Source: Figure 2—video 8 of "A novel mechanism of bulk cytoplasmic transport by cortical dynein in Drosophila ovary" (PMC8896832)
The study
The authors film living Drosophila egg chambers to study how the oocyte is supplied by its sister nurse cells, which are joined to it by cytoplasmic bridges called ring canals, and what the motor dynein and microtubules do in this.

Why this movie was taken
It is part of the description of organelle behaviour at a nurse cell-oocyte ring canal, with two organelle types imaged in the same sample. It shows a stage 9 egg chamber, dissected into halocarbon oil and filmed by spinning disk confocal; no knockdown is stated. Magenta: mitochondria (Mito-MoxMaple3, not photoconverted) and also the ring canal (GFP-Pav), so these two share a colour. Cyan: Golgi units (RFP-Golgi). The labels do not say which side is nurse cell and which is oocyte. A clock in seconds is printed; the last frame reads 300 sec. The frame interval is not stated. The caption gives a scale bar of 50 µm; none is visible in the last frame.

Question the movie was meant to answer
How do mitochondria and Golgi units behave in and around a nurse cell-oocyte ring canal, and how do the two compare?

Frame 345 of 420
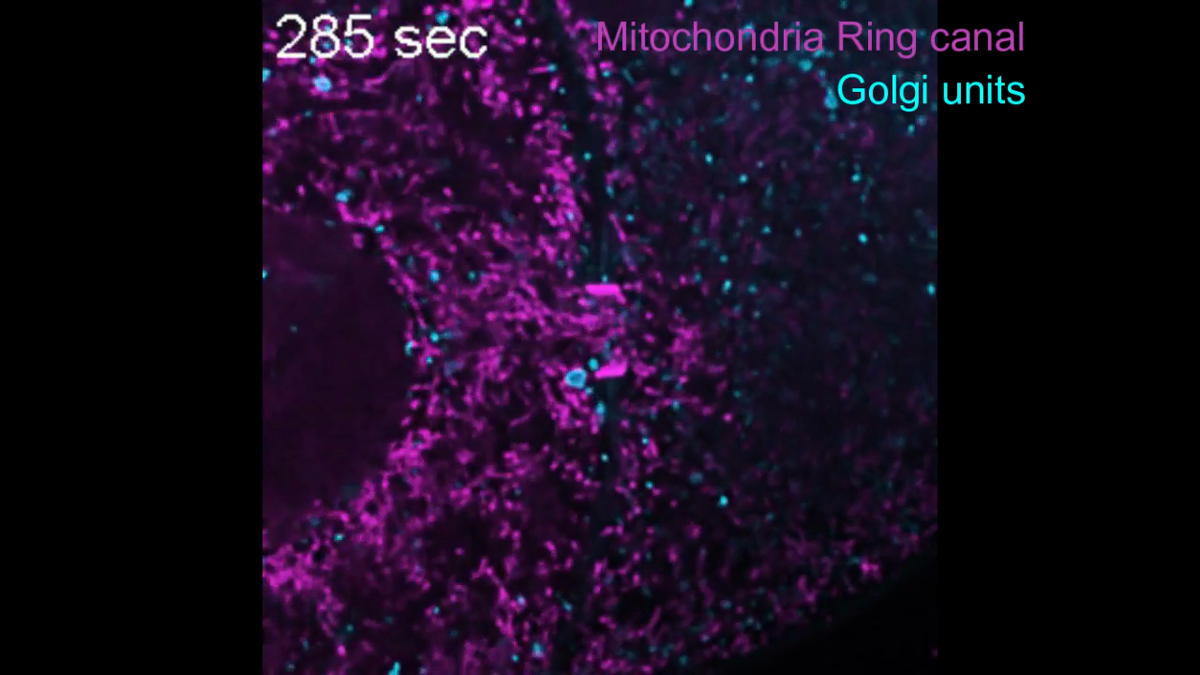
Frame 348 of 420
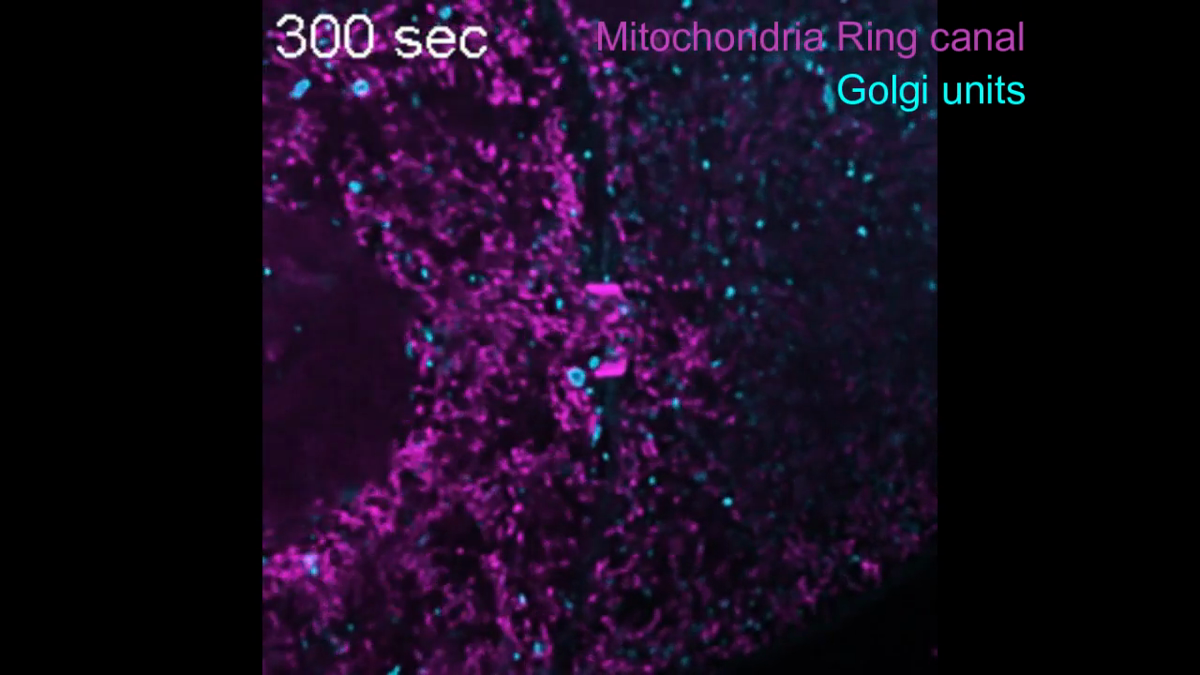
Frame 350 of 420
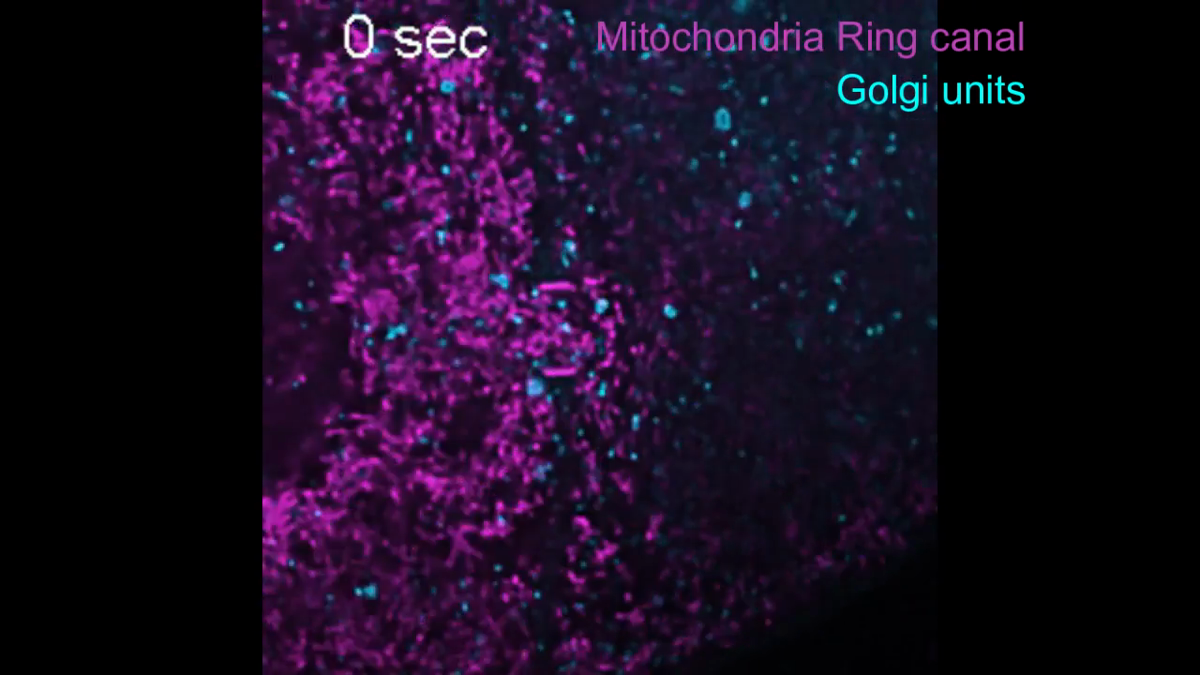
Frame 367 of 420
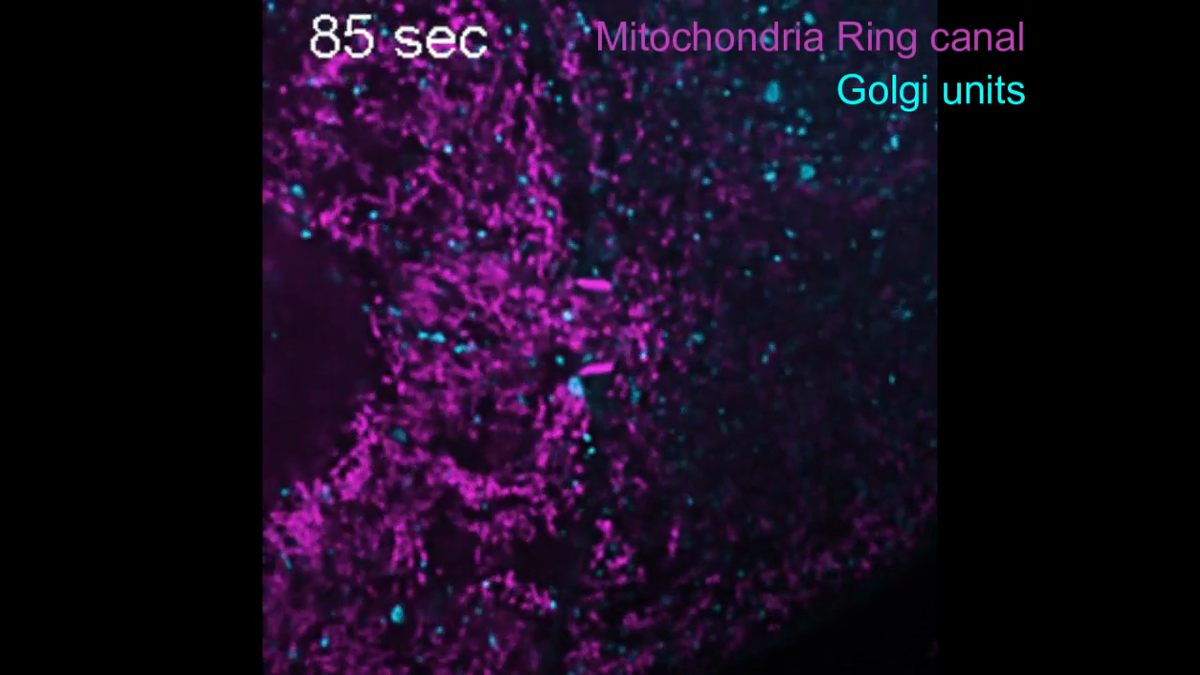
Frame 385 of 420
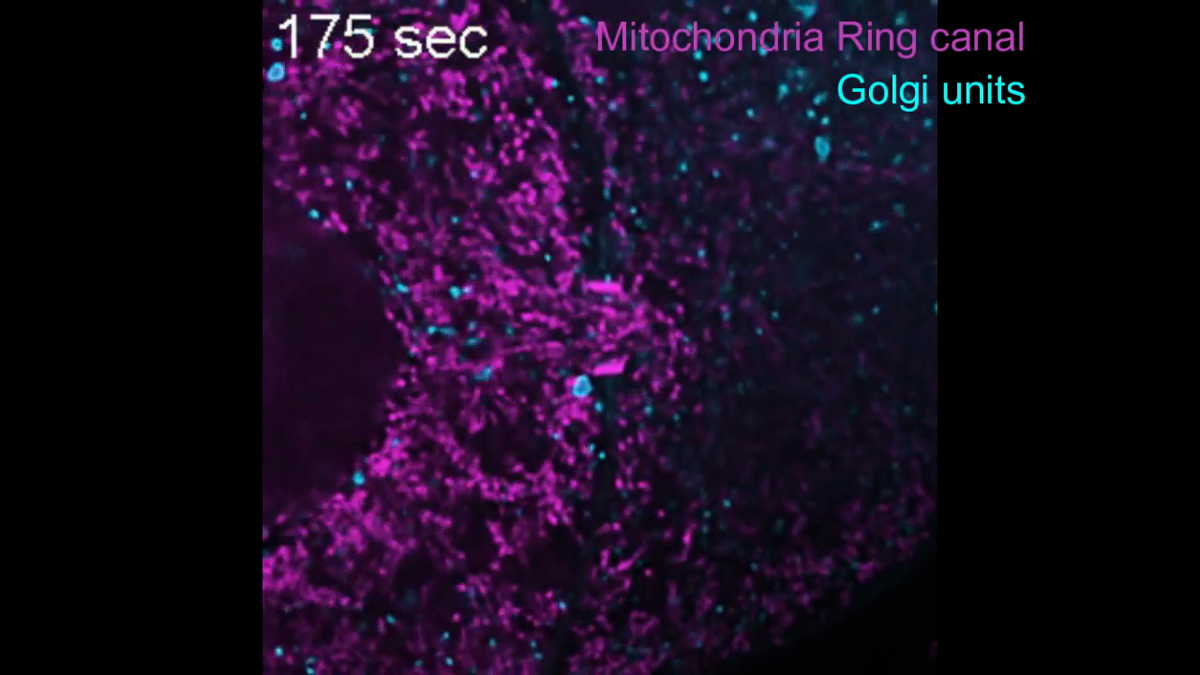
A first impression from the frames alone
A mitochondria-poor parcel with a Golgi unit inside crosses the canal as a coherent piece. Seen: a gap in the mitochondria with a small Golgi unit in it approaches the canal, and both enter at about 115-120 sec. The Golgi unit then fades, but the gap reaches the oocyte end by 145-150 sec with mitochondria moving beside and behind it. Inference: a gap has no motor of its own, so its passage points to moving cytoplasm rather than organelle-by-organelle hauling. It also stays recognisable for tens of seconds, so mixing in the lumen is probably weak. Whether it is plain cytosol or holds an unlabelled body such as ER, a lipid droplet or a yolk precursor is unknown, and the latter could be hauled.

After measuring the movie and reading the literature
Mitochondria-poor patch enters a ring canal, then thins
In one fly egg chamber, a patch of cytoplasm with few mitochondria and a Golgi unit inside drifted from a nurse cell into the bridge leading to the egg, consistent with cytoplasm flowing in bulk, but it thinned and could not be followed across as one intact piece.

Not established: that the patch crosses intact (0 of 1 events), that it repeats (0 clear repeats in 4 other movies), or that it proves flow. What remains is one patch in one canal.

Nurse cells feed the fly oocyte through ring canals. The source paper argues that cytoplasm is swept through in bulk by dynein-driven microtubules. The first reader saw a mitochondria-poor patch with a Golgi unit inside cross as a coherent piece, and read this as flow.

The approach is real. In the second close-up replay, at 5 s per frame with no repeated frames, a dark patch upstream of the lower rim bar contains a Golgi unit. In the rim's frame the Golgi unit advances at 50 nm/s for 65 s and reaches the canal at about 120 s; the darkest point of the patch covers the same distance. The patch pattern stays recognisable for about 35 s, longer than most nearby texture, though a template begun 25 s later did less well.

The coherent crossing is not. The patch thins from about 6 µm² to a wedge and then to about 1.5 µm²; both trackers jump at frames 376-379, so the remnant at the oocyte end may not be the same patch. The patch centroid moves more slowly than the Golgi unit (34 against 50 nm/s), and their steps are uncorrelated (r = 0.14). So the Golgi unit and the patch share a direction, not a demonstrated rigid motion.

In this canal mitochondria move at 80-110 nm/s mid-lumen and 16-47 nm/s beside the bars, even after static rim glow is removed. That gradient could explain the thinning, but the cause is untested, and a second canal (fig3-video1) did not show it.

Does the patch show flow? It fits, but a gap is the complement of its borders, so organelles hauled at similar speeds would carry it too. The strong evidence is the paper's own: inert GEM and bright-field particles. No label shows what the patch contains.

The paper reports bulk movement from this movie and plots a kymograph of this canal in Fig 2G, with undiscussed dark streaks parallel to the tracks. In the text and figures opened it does not describe the gap or a cross-canal profile, and its kymograph lines, about 5 µm wide, average across the canal. The nearest other paper opened measures a velocity gradient in Nitella.

Verdict: an ordinary instance of the bulk movement already reported, with the 'coherent piece' and 'weak mixing' claims dropped.

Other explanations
1) Organelles hauled individually at similar speeds with the gap passive between them (about 15%). For: the gap is the complement of its borders; Golgi and gap steps uncorrelated; the paper does not completely exclude cargo motors. Against: the paper's GEM and bright-field results; wall-to-centre speed gradient in this canal.
2) Unlabelled body (ER, lipid, yolk precursor) that is itself hauled (about 5%). For: round, very dark at frames 364-368. Against: thins to a wedge and loses three quarters of its area. No label to test it.
3) Unrelated gaps or a change of focal plane imitating passage (about 10% for the approach; about 50% for the final stretch, frames 376-380). For: tracker jumps, area collapse, Golgi fading, a diffuse magenta curtain across the canal at 370-377. Against, for the approach: a continuous Golgi track over 65 s and template correlation above the shuffled null.
4) Stage drift: rejected, tracking is in the rim's frame.

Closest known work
PMC8896832 (source, opened): same conclusion of bulk flow, from kymographs of this movie, microtubules, bright-field and GEM particles; differs in not following a gap or a cross-canal profile. PMC4690613 (opened): measured velocity gradient in Nitella cytosol, argued to promote mixing; same kind of measurement, different organism, speed and driver, no ring canal. PMC4966953 and PMC8548275 (search abstracts only): flow inference in embryos and oocytes, and hydraulics in the nematode germ line. Left as new: only the tracked thinning of one patch, and an unreplicated speed gradient in one canal. Six searches found no paper on an organelle-poor patch crossing a ring canal.

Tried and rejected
Came out against: step-to-step co-movement of Golgi and patch (r = 0.14); intact crossing (area loss and tracker jumps); graded profile in fig3-video1 with and without rim correction; persistence of a template started at frame 366. Uninformative: fig2-video9 at 15 s steps (control correlations 0.09-0.15); its dynein-RNAi windows were static (shift 0, correlation 0.83-0.90) but were not confirmed to lie in the canal lumen. Relative-threshold area failed in many frames. Scale from the drawn zoom box conflicted with image matching and was dropped. The argument that a motorless gap proves advection is rejected on logic.

